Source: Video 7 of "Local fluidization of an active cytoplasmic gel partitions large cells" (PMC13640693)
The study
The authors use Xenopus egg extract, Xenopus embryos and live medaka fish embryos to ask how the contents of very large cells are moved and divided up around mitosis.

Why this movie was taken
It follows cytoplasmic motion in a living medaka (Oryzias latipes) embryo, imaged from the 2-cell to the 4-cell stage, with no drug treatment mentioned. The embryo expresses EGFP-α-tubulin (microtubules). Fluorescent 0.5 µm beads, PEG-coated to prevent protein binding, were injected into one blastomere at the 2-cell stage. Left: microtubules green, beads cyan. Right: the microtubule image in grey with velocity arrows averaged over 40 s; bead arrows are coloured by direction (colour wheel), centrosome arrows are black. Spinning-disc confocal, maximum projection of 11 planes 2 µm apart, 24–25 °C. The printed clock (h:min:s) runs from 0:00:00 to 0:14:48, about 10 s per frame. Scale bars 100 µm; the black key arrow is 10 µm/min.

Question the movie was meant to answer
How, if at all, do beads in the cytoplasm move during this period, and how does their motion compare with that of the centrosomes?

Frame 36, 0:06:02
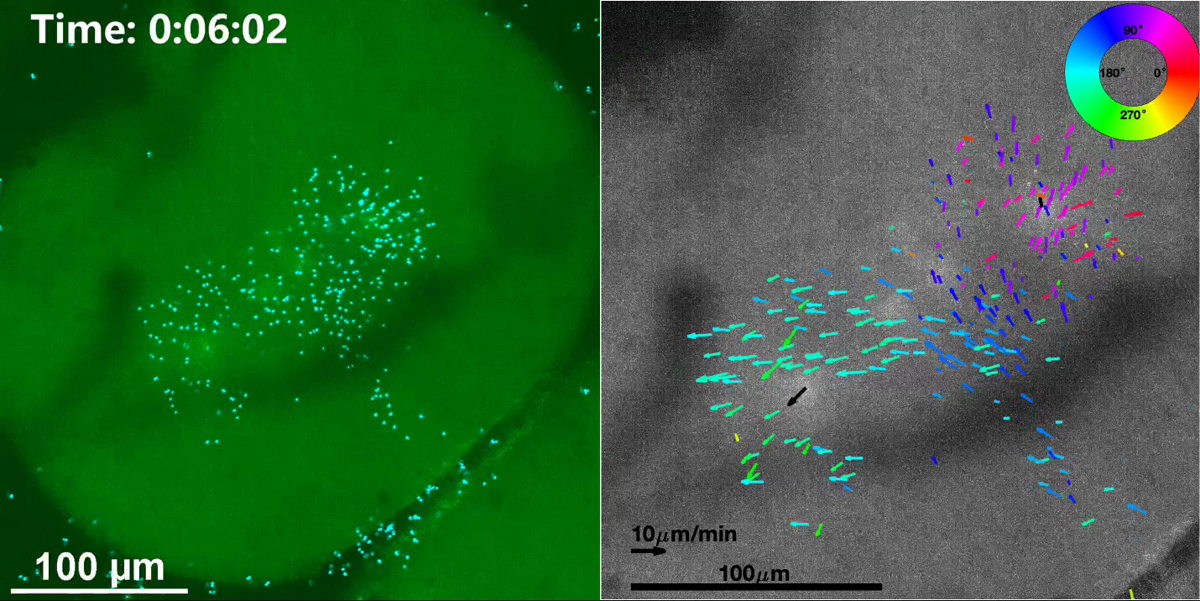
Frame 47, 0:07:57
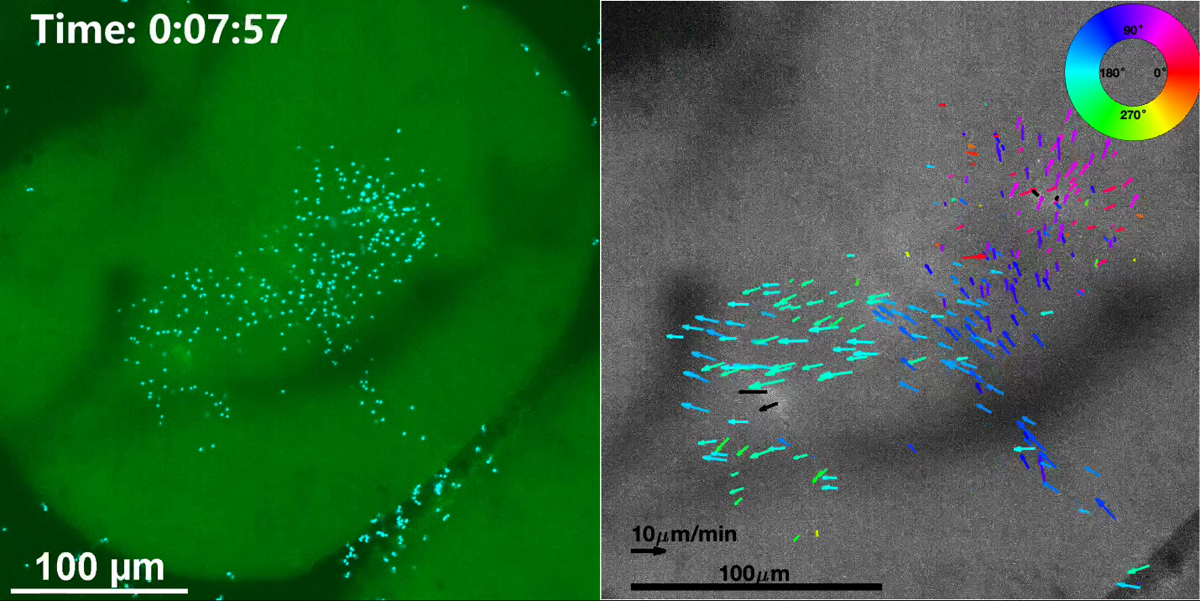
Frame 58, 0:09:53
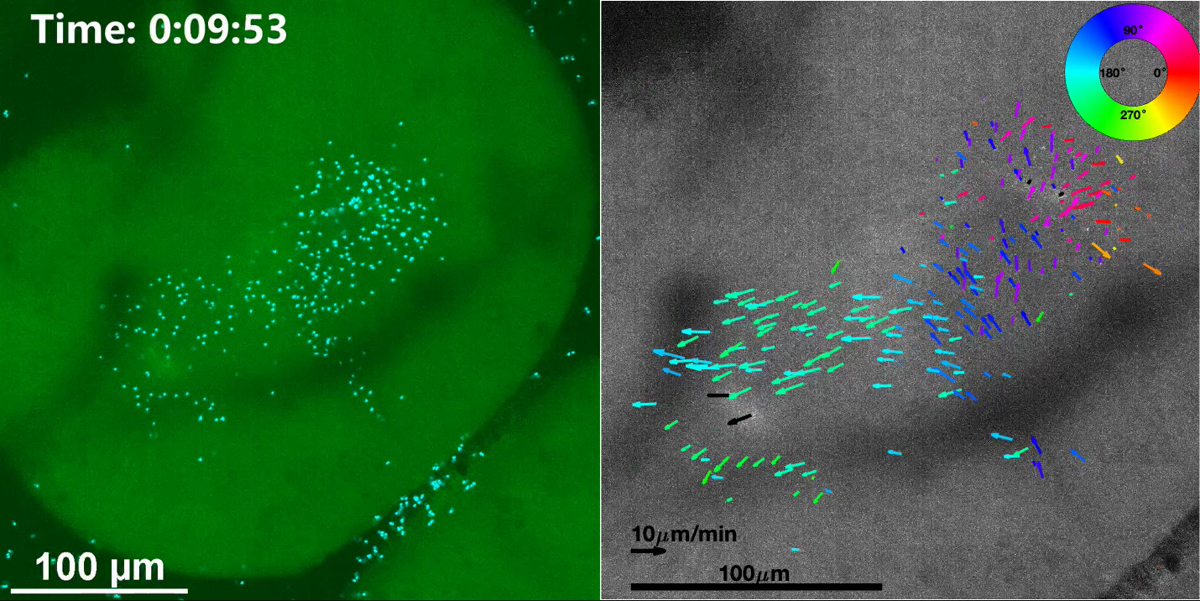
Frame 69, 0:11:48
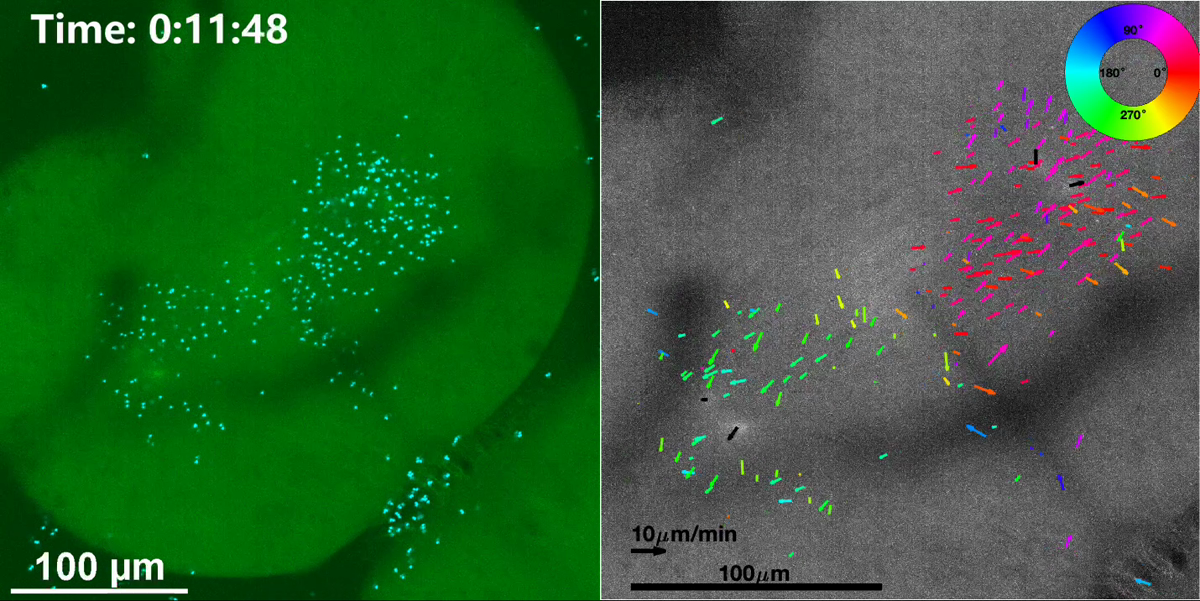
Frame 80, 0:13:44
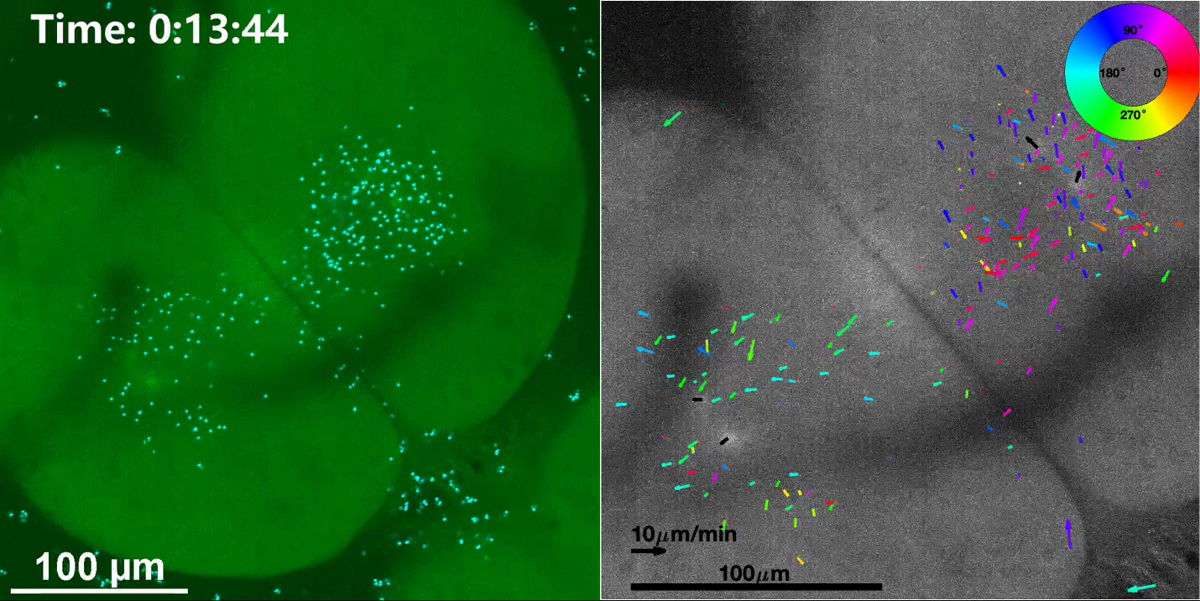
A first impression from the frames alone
The furrow cuts through the old midzone site rather than the later midpoint between the aster pairs. Seen: around 0:06:02 the fading midzone lobes lie close to the midpoint between the centrosomes. The aster farther from the upper cell edge then travels farther, which moves that midpoint toward it. The furrow line, visible from about 0:12:10, runs through roughly the place the midzone last occupied. It stays there to 0:14:48, about 10 µm by eye from the current midpoint between pairs, on the side of the other aster. Inference: the division plane may be fixed where the asters first met, minutes before a notch appears, and may not follow later unequal aster travel. Known from other work: in frog eggs and extract, cleavage regulators gather where asters meet. Whole-embryo shift or an obliquely viewed furrow could mimic this.

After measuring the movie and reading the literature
Furrow appears near the old midzone position
In the one medaka embryo cell examined, the two spindle poles travelled unequally, so their halfway point and the microtubule-poor gap between them slid about 9 µm to one side, yet the cleavage furrow first appeared close to where the spindle midzone had been five to six minutes earlier, which is also near the middle of the cell.

What is missing comes first. This is one cell and one furrow (1 of 1). No marker shows when the cortex was told where to cut, no other opened movie contains a furrow, and the source figures could not be viewed. Cause and timing are untested.

A large embryo cell cuts between its two microtubule asters. Does the cut follow the asters as they move, or keep to where they first met? At 6:02 the fading midzone lobes lie at the halfway point between the centrosomes. Then the lower-left aster travels 37 µm and the upper-right one 16 µm, so the halfway point shifts about 10 µm to the lower left by frame 60 and stays there. When the furrow appears (frames 65-74) it is 0-3 µm from the old midzone and 7-9 µm from the current halfway point. It is narrow in a 20 µm deep projection, so not strongly tilted there. The match with the midzone survives correction for movement of the cell outline, which accounts for about a quarter of the halfway point's shift.

Several measurements weaken the claim. The furrow creeps about 2 µm towards the halfway point, and by the last frame one stretch of it is almost equally far from both candidates. The furrow also lies 1-3 µm from the cell's middle in two rows, though about 8 µm off in a third. The midzone was near the middle too, so early marking and simple bisection cannot be told apart.

The pixels add something new. The tubulin-poor gap between the asters did not stay at the old site but slid about 9 µm with them (7 µm relative to the cell), in both panels. It crossed the final furrow line around frames 45-51. Bead flow carries a point from the old midzone about 6 µm away from the furrow at frame 72, but only 3-4 µm at the end, about 2 standard errors. Beads near the plane briefly reverse as the furrow appears, and the gap is untraceable at frames 65-68, so a snap-back is possible.

The interpretation is partly supported: in this cell the furrow did not form at the later aster midpoint. That it was fixed where the asters first met is one reading (about 40%). The nearest opened paper shows, in zebrafish, the band forming where asters meet, and the source says the medaka furrow follows actin clearing. What is left as new is a single-cell comparison with unequal aster travel. An Aurora B or anillin reporter, imaged in 3D in cells whose midzone is off centre, would decide.

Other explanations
1. Cell geometry, the furrow bisects the cell (about 30%). For: within 1-3 µm of the outline midpoint at s 180-220, frames 72-86. Against: about 8 µm off at s=140, and other rows are cropped, so the geometric centre is uncertain. The midzone was also near centre (3-5 µm) at frame 36, so this cell cannot separate the two.
2. The interzone snaps back and becomes the furrow (about 20%). For: midplane beads reverse to +1.6 ± 0.8 and +1.7 ± 0.4 µm/min at frames 61-65, and the dark minimum goes from -15 to +1 px between frames 61-64 and 68-74. Against: integrated bead motion recovers only 1-2 of 16 px. Bead numbers at the plane are low and the gap is untraceable at frames 65-68, so it is not excluded.
3. Furrow curved above or below the 20 µm slab, or 3D aster tilt exaggerating unequal travel (about 10%). A strong tilt inside the slab is unlikely; outside it is untested.
4. Whole-cell drift alone: rejected. It accounts for about 6 of 25 px of the midpoint shift.

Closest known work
Nearest opened: PMC12916326 (zebrafish, passages): interphase asters define the cleavage plane, and the actin band forms where astral microtubules meet, surrounded by an actin-depleted zone. Same: fish blastomere, plane set where asters meet. Different: the passages read do not compare the plane with asters that move on unequally. What is left as new is that single-cell comparison.
PMC13640693 (source, opened in passages): furrow where F-actin cleared; no offset test in the passages read.
PMC2686166 (zebrafish Aurora B, opened in passages): microtubule-free zone at the initiating furrow; redundant astral and midzone signals; no displacement test.
PMC10834446 (medaka Ran-GTP, opened in passages): two centrosomes without chromosomes suffice for a furrow between them.
PMC7759381 (frog extract co-movement): search abstract only.
PMC3031131, PMC2171391, PMC4281018: seen only in a reference list, not opened.
Classical echinoderm work on furrow persistence after spindle displacement is recalled, not checked.

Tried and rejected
Drift: outline rays show a shift too small to explain the offset, though it explains about a quarter of the midpoint's travel. The dark bands in the field hardly move while the cell does and were not used for registration. Arrow inpainting as the cause of the moving gap: rejected, the arrow-free left panel agrees. Noise: from frame 39 off-plane null windows give contrast <=1.1 against 2-6 for the gap to frame 60; the gap falls to 1.9 at frame 63 and 0.6-0.7 at frames 66-69, no better than the null, and its bootstrap interval at frames 65-67 is -19 to +25. At s 160-230 the gap cannot be located at frames 57-64, so the hand-over from gap to furrow is unresolved. Bead advection as the gap's return route: integrated and insufficient. Literature searches for furrow commitment against displaced asters found no direct match, in open papers only.

